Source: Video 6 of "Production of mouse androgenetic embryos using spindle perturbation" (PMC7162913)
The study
The authors treat mouse oocytes arrested at metaphase of the second meiosis with low doses of nocodazole, a drug that destabilises microtubules, and test how this affects the spindle, the chromosomes and cell division once the oocyte is activated.

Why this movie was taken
It follows a contractile ring protein in a drug-treated oocyte, for comparison with an untreated control filmed separately. The oocyte was injected with mRNAs for Histone H2B-mRFP1 (magenta, chromosomes) and EGFP-Anillin (green, made from an Anillin C-terminal construct; Anillin is a conserved component of the contractile ring). It was activated without sperm, in strontium-containing medium with 0.08 µg/ml nocodazole, at 37 °C. Spinning disk confocal; stacks of 16 planes 1 µm apart were collected, but how they were combined for the movie is not stated. Single panel showing part of one oocyte. The printed clock (hr : min) runs from 00:00 to 02:00 over 25 frames, so about 5 min per frame if evenly spaced; what time zero marks is not stated for the movie. No scale bar is visible in the frames seen.

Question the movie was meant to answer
Where is Anillin in the nocodazole-treated oocyte after activation, does its distribution change over time, and how does it relate to the chromosomes and the cell surface?

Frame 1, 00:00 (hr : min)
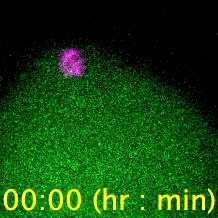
The mouse egg is a very large cell held at metaphase II, with its chromosomes on a small spindle just beneath the cortex. Strontium drives calcium rises that, from other work, lead to destruction of cyclin B and securin: sister chromatids separate, and a contractile ring of actin and myosin pinches one set into a small second polar body. Anillin links actin, myosin, RhoA and septins to the membrane, so it normally concentrates where the ring forms. The spindle and the chromosomes, which send a Ran-GTP signal to the nearby cortex, help place that ring. Low nocodazole weakens the microtubules, so this experiment asks where Anillin goes when spindle guidance is impaired.

At this point the oocyte shows no sign of dividing. The H2B-labelled chromosomes form one compact mass right at the cell's edge, not two separated sets, consistent with metaphase or a stage before visible segregation; the spindle itself is unlabelled. EGFP-Anillin is spread through the cytoplasm, with no cortical band, cap or ring, even beside the chromosomes. Its fainter signal toward the edge probably reflects the thinner, curved cell margin rather than true depletion. The surface is smoothly rounded, without a furrow or bulge, so Anillin has apparently not yet been recruited.

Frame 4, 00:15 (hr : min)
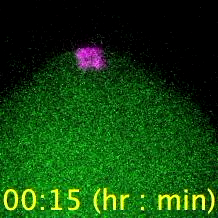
The chromosomes turn and change outline without separating, and the oocyte has not visibly begun to build a contractile ring. The H2B-labelled mass narrows by 5 min, as a metaphase plate seen edge-on would, then widens along the cell surface over the next 10 min. By 15 min it is wider than deep, with a slightly dimmer middle and a shallow notch on its cytoplasmic side. Its labelled area is the same at 0, 10 and 15 min, so a plate tilting on a weakened spindle explains the change at least as well as chromatids beginning to part. In the untreated oocyte of this study, two sets are already more than two plate lengths apart by 10 min, although the two clocks may not start at the same stage. Weakened microtubules probably cannot pull the chromatids apart here, or anaphase has not yet begun.

EGFP-Anillin remains diffuse in the cytoplasm, with no cortical band beside the chromosomes and no furrow. In the untreated oocyte Anillin gathers only at 15 to 20 min, after the sets have parted, so its absence this early cannot yet be blamed on nocodazole.

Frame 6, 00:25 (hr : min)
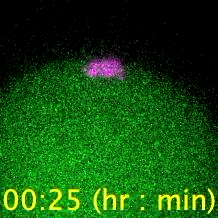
The chromosomes now show a longer face along the cortex but still have not resolved into two sets. The H2B-labelled mass lengthens slightly by 20 min, then becomes clearly longer and shallower by 25 min, with faint projections at its ends. The dimmer middle and notch have not opened into a gap; the label runs continuously across it. The chromosome group is probably tilting or rotating. Sister chromatids that have lost cohesion but cannot be pulled far by weakened microtubules, with a few straying at the ends, could give a similar outline.

The cortex beside the chromosomes has also flattened. From 5 to 15 min the chromosomes sat on a low rise, as eggs often show where chromatin has polarised the cortex; by 25 min that rise is gone and they lie within the rounded outline. Cortical remodelling could do this, or the oocyte rolling or settling. EGFP-Anillin remains cytoplasmic, with no cortical enrichment or furrow, so the flattening is not accompanied by visible ring assembly.

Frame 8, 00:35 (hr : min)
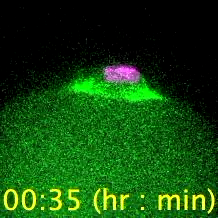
The oocyte has now recruited Anillin to its cortex, and abruptly. EGFP-Anillin is still diffuse at 30 min, but by 35 min it forms two intense patches at opposite cell margins joined by a dimmer band, as a ring or collar seen nearly edge-on would. The collar spans about a third of the estimated egg diameter. Cytoplasmic signal is about a tenth lower than at 30 min, but it varied by a similar amount earlier, so depletion of the cytoplasmic pool is not shown. From other work, Anillin's C-terminus carries RhoA-, lipid- and septin-binding domains (PMC12013513), so this suggests a burst of RhoA activity as Cdk1 falls.

The collar is much wider than the chromosome mass and lies on its cytoplasmic side, at the base of a low bulge, so all visible H2B sits outside it. If it closed there, all the chromatin could leave the egg. In the untreated oocyte of this study Anillin instead gathers between two separated sets. Weakened microtubules still permit cortical recruitment near chromatin: nocodazole does not block the chromosome-induced cortical protrusion in mouse eggs (PMC3179692), perhaps because chromatin signals through Ran-GTP.

The chromosome mass narrows and tilts at 30 min, then widens again, as a rotating plate would.

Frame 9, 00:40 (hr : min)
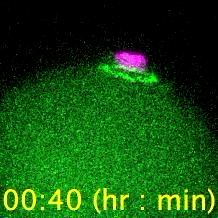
The contractile ring is now constricting beneath the chromosomes. The EGFP-Anillin collar loses about two-fifths of its width in 5 min and its two broad patches give way to a thin, continuous outline. Tilt alone would not shorten the long axis of a circular ring, so this is probably real closure, driven by myosin II sliding actin filaments that Anillin helps tether to the membrane. The bright collar signal falls at the same time to about a sixth of its 35 min value, however, so a different focal level may account for part of both changes. The outline now has two strands around a darker gap, as expected for the near and far sides of a ring seen obliquely. The outer strand overlaps the base of the chromosome mass, perhaps only in projection.

All visible H2B remains in one compact mass outside the ring, with no second set left in the egg. Weakened microtubules therefore have not blocked ring assembly or early constriction, but the ring does not pass between two chromosome sets, making loss of all the chromosomes from the egg more likely.

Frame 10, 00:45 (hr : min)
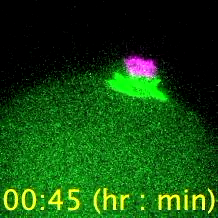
The oocyte keeps a strong Anillin collar around the base of the bulge, but the ring has not closed further. EGFP-Anillin fills the gap between the two strands seen at 40 min and forms a deep, nearly continuous band, bright enough to saturate and hide internal detail. Its bright signal is back to about the 35 min level, so the thin outline at 40 min was probably partly a focal effect and this frame need not mean a new wave of recruitment. The base spans about two-thirds of the 35 min width, slightly more than at 40 min, so net narrowing has been kept without further closure. The band tapers toward the chromosomes and is notched at its sides, most clearly on one side. This fits a neck starting to form below the protrusion, as a furrow folds the membrane between an outer and an inner rim, though a tilted ring could look similar.

Sustained RhoA activity probably holds Anillin along this wall; the slight dip in cytoplasmic signal is no larger than earlier fluctuations. The H2B-labelled chromosomes remain one compact block, slightly deeper, resting on the collar's outer edge. No second set is visible in the egg, so all the chromatin still appears to lie on the polar-body side.

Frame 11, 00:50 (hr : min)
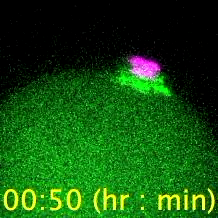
The oocyte's Anillin collar dims while its ring narrows a little more. EGFP-Anillin, a solid saturated band 5 min ago, is now thinner, dimmer and patchy, with a broken inner edge and less than half the bright signal. Its base is about a sixth narrower than at 45 min, and nearly all of that comes from one side moving in while the other stays at the cell margin. This hints that the ring is being drawn in unequally. RhoA activity may be falling, releasing Anillin, but the collar dimmed more strongly at 40 min and then came back, so a focal shift is at least as likely. Cytoplasmic signal rises slightly through much of the egg, not only beside the collar, so it does not show Anillin being released there.

The H2B-labelled chromosomes remain one compact, slightly more tilted mass, overlapping the collar's outer edge. The neighbouring egg surface looks fuller, making the bulge less distinct, although the chromosomes stand as far out from the egg as before; slight rolling of the oocyte could do this. No second chromosome set is visible in the egg, and the chromatin is not yet visibly cut off from it.

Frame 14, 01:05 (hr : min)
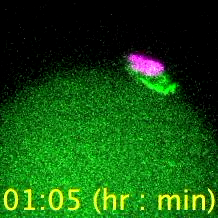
The oocyte's contractile ring is constricting again, and unevenly. The Anillin collar breaks into dim patches and narrows at 55 min, then by 60 min reappears as a short, bright band more than a third narrower than at 50 min, spanning roughly an eighth of the estimated egg diameter. Nearly all of this narrowing comes from one side moving inward while the opposite edge stays near the cell margin. The chromosomes barely move meanwhile, so rolling of the oocyte explains little of the offset; myosin II is probably pulling that side in faster. In mouse eggs a furrow can start on one side, and a meiotic midzone induces furrowing only locally (PMC3179692). By 65 min the band opens into a tilted loop, with a bright inner strand and a fainter outer one, and is no narrower. This fits a smaller ring seen obliquely, still open. The swings in brightness between frames are probably partly focal, while the net narrowing runs through them.

The H2B-labelled chromosomes flatten and lengthen slightly, perhaps through tilting, but remain one mass on the outer side, now off-centre over the collar. With no second set visible in the egg, the ring still seems placed to cut off all the chromatin, though it has not visibly done so.

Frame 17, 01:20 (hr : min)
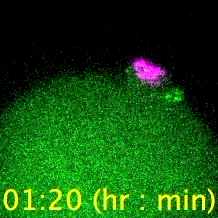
The oocyte's contractile ring is coming apart after narrowing to one side of the chromosomes. The Anillin loop thins and breaks up by 10 min past the hour without getting narrower, so much of its signal fades in place. By 15 min its chromosome side is nearly gone, and by 20 min only a small, spotty cluster remains at the cell margin, beside the chromosomes. This could be the remnant of a ring that has closed off-centre, or the last patch of one that has failed; a focal shift could hide part of it. RhoA activity is probably falling in either case. In the untreated oocyte of this study Anillin stays concentrated between the two sets to the end of its two-hour recording, so a ring without a full midzone may be harder to sustain.

The H2B-labelled chromosomes remain one mass, more steeply tilted and slightly deeper; their inward shift is largely shared with the egg surface. Faint EGFP still outlines a small dome around them, so the protrusion has not sunk back. Without a membrane label the neck cannot be followed. Published work at a higher nocodazole dose found chromatin-induced cones that failed to pinch off (PMC2746308), whereas another oocyte of this study at this dose shows the whole chromosome mass passing into a small body outside a smooth egg surface. Both outcomes remain open here.

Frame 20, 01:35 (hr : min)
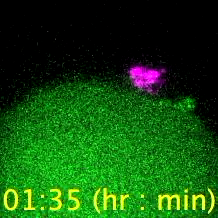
The small protrusion holding the chromosomes now looks cut off, or nearly so, from the egg's cytoplasm. EGFP over and beside the chromosomes holds steady to 1:30, then falls by more than half by 1:35, while H2B is unchanged and the egg's own EGFP changes by less than a tenth. A bulge in free exchange with the egg should keep a similar level, so this favours a closed or very narrow neck. Rotation that carried the protrusion's cytoplasm out of view could look the same, and there is no membrane label, so separation is not shown.

The H2B-labelled mass changes from a tilted bar to an irregular wedge with its narrow end toward the egg. By 1:35 it stands almost entirely outside the main cytoplasm, whose margin has dropped away beside it. No second chromosome set appears in the egg.

The oocyte's remaining Anillin is dispersing. The cluster stays bright and compact until 1:30, then by 1:35 turns dimmer and more spread along the margin, farther from the chromosomes. This fits continued loss of active RhoA, or a remnant of off-centre ring closure, as a midbody remnant would be.

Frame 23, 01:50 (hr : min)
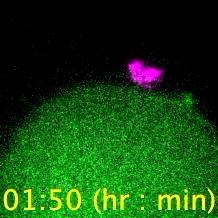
The oocyte keeps a small Anillin remnant at its cortex and shows no sign of building a second ring. The cluster is still spotty at 1:40 and 1:45, then looks smaller and dimmer by 1:50. The egg's whole EGFP signal also dips by about an eighth in that frame, and the remnant keeps the same brightness relative to the cytoplasm, so this last step does not show a loss of Anillin. Across the interval it remains only about a quarter brighter than the cytoplasm at most, as expected of residual RhoA activity or a fading remnant of an off-centre ring.

The H2B-labelled chromosomes remain one mass at the egg surface but become two-lobed, with a notch on the outer side that deepens by 1:50. The lobes could be incompletely parted chromatid groups, or a folded or rotating mass; they stay joined. No pronucleus-like swelling is visible, whereas in the untreated oocyte of this study both sets have become round, nucleus-like bodies well before this clock time, although the clocks may not be aligned.

The egg margin shifts beneath the chromosomes, while chromatin and remnant keep nearly the same spacing. Rolling or reshaping of the egg could do this, so it does not show that the chromatin is free. EGFP around the chromosomes stays very low, so a separate small polar body remains the likelier reading, but a protrusion with a thin connection is possible.

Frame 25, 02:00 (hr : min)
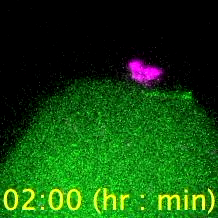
The oocyte still holds some Anillin at its cortex. The remnant patch blurs into faint spots at 1:55, and by 2:00 EGFP-Anillin forms a thin line along a flat stretch of egg surface, from the base of the chromosomes to the old remnant site. A fainter strip was visible along the same stretch at 1:35, so this is probably residual Anillin coming and going from view, held by residual RhoA activity, though renewed recruitment is possible. The line could be a weak, edge-on band from the earlier collar, or cortex under a small polar body. It is far fainter than the early collar, and no new furrow appears.

The H2B-labelled chromosomes stay one two-lobed mass just outside the line, with no second set in the egg and no pronuclear swelling; the untreated oocyte has two round nuclear bodies at this clock time. Here, then, nocodazole still allowed Anillin recruitment and constriction at the base of a protrusion, but without visible division of the chromatin between egg and polar body. Full expulsion of the chromatin is the likelier outcome, given how little EGFP remains around it, but separation remains unproven without a membrane marker.

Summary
A mouse egg divides very unequally: loss of Cdk1 activity lets sister chromatids part and RhoA build an actin-myosin ring at the cortex near the spindle, which pinches one chromatid set into a small polar body. Here nocodazole weakened the microtubules, and the chromosomes never visibly separated. From 0:00 to 0:30 the H2B-labelled mass turned and changed outline at the cortex, while Anillin remained cytoplasmic. By 0:35 Anillin had concentrated in a wide collar beneath the chromosomes, at the base of a low bulge. The collar's width fell from about a third of the estimated egg diameter at 0:35 to about an eighth at 1:00, mostly from one side, while its brightness swung up and down, probably partly with focus. It broke up from 1:10, leaving a spotty cluster at one side by 1:20. Between 1:30 and 1:35 the EGFP around the chromosomes fell by more than half while the egg's own signal barely changed. A small remnant persisted, and a faint cortical line was present at 2:00. The chromosomes ended as one two-lobed mass at the egg's outer surface, with no second set visible inside.

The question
The movie answers most of this. Anillin's distribution clearly changes: cytoplasmic at 0:00, a cortical collar at 0:35, a narrower, off-centre collar at 1:00, a small lateral cluster at 1:20 and a faint line at 2:00. Throughout the collar stage it lies between the chromosomes and most of the egg, around the neck of the protrusion, overlapping the chromosome base in places. In the untreated oocyte filmed for comparison, two chromosome sets part by 0:05 to 0:10, Anillin gathers between them from 0:15 and stays there to 2:00. The treated ring therefore differs in having all the visible chromatin on its outer side and in losing its signal early. The movie does not show whether the ring fully closed, because neither the membrane nor the spindle is labelled, and one oocyte of each kind cannot show how general the differences are.

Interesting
First, all visible chromatin lies outside the collar, and the EGFP around it later drops independently of the egg. The egg has probably expelled its whole genome into a tiny polar body; a second oocyte of this study at this drug dose shows exactly that in transmitted light. I am sure of the position, less sure of separation, since at a higher dose such chromatin-induced cones failed to pinch off (PMC2746308). A membrane dye, or photobleaching the protrusion to test exchange with the egg, would decide it.

Second, Anillin reaches the cortex within one frame interval without any chromosome separation. Chromatin signals plus falling Cdk1 may suffice, as nocodazole does not block the chromosome-induced cortical protrusion (PMC3179692). Residual midzone signals are an alternative: in another treated oocyte of this study the midzone protein PRC1 gathers around unsegregated chromosomes, although it is seen only late. The timing is firm, the cause a guess. Imaging a RhoA sensor with labelled microtubules, and blocking Ran-GTP or the RhoA activator Ect2, would test it.

Third, the ring draws in from one side and the last bright Anillin sits beside the chromosomes. It could be a midbody-like remnant of off-centre closure or the last patch of a failing ring. The one-sided narrowing is clear, because the chromosomes barely move meanwhile; the nature of the remnant is not. Myosin imaging, central-spindle markers and photobleaching one side of the collar could distinguish these.

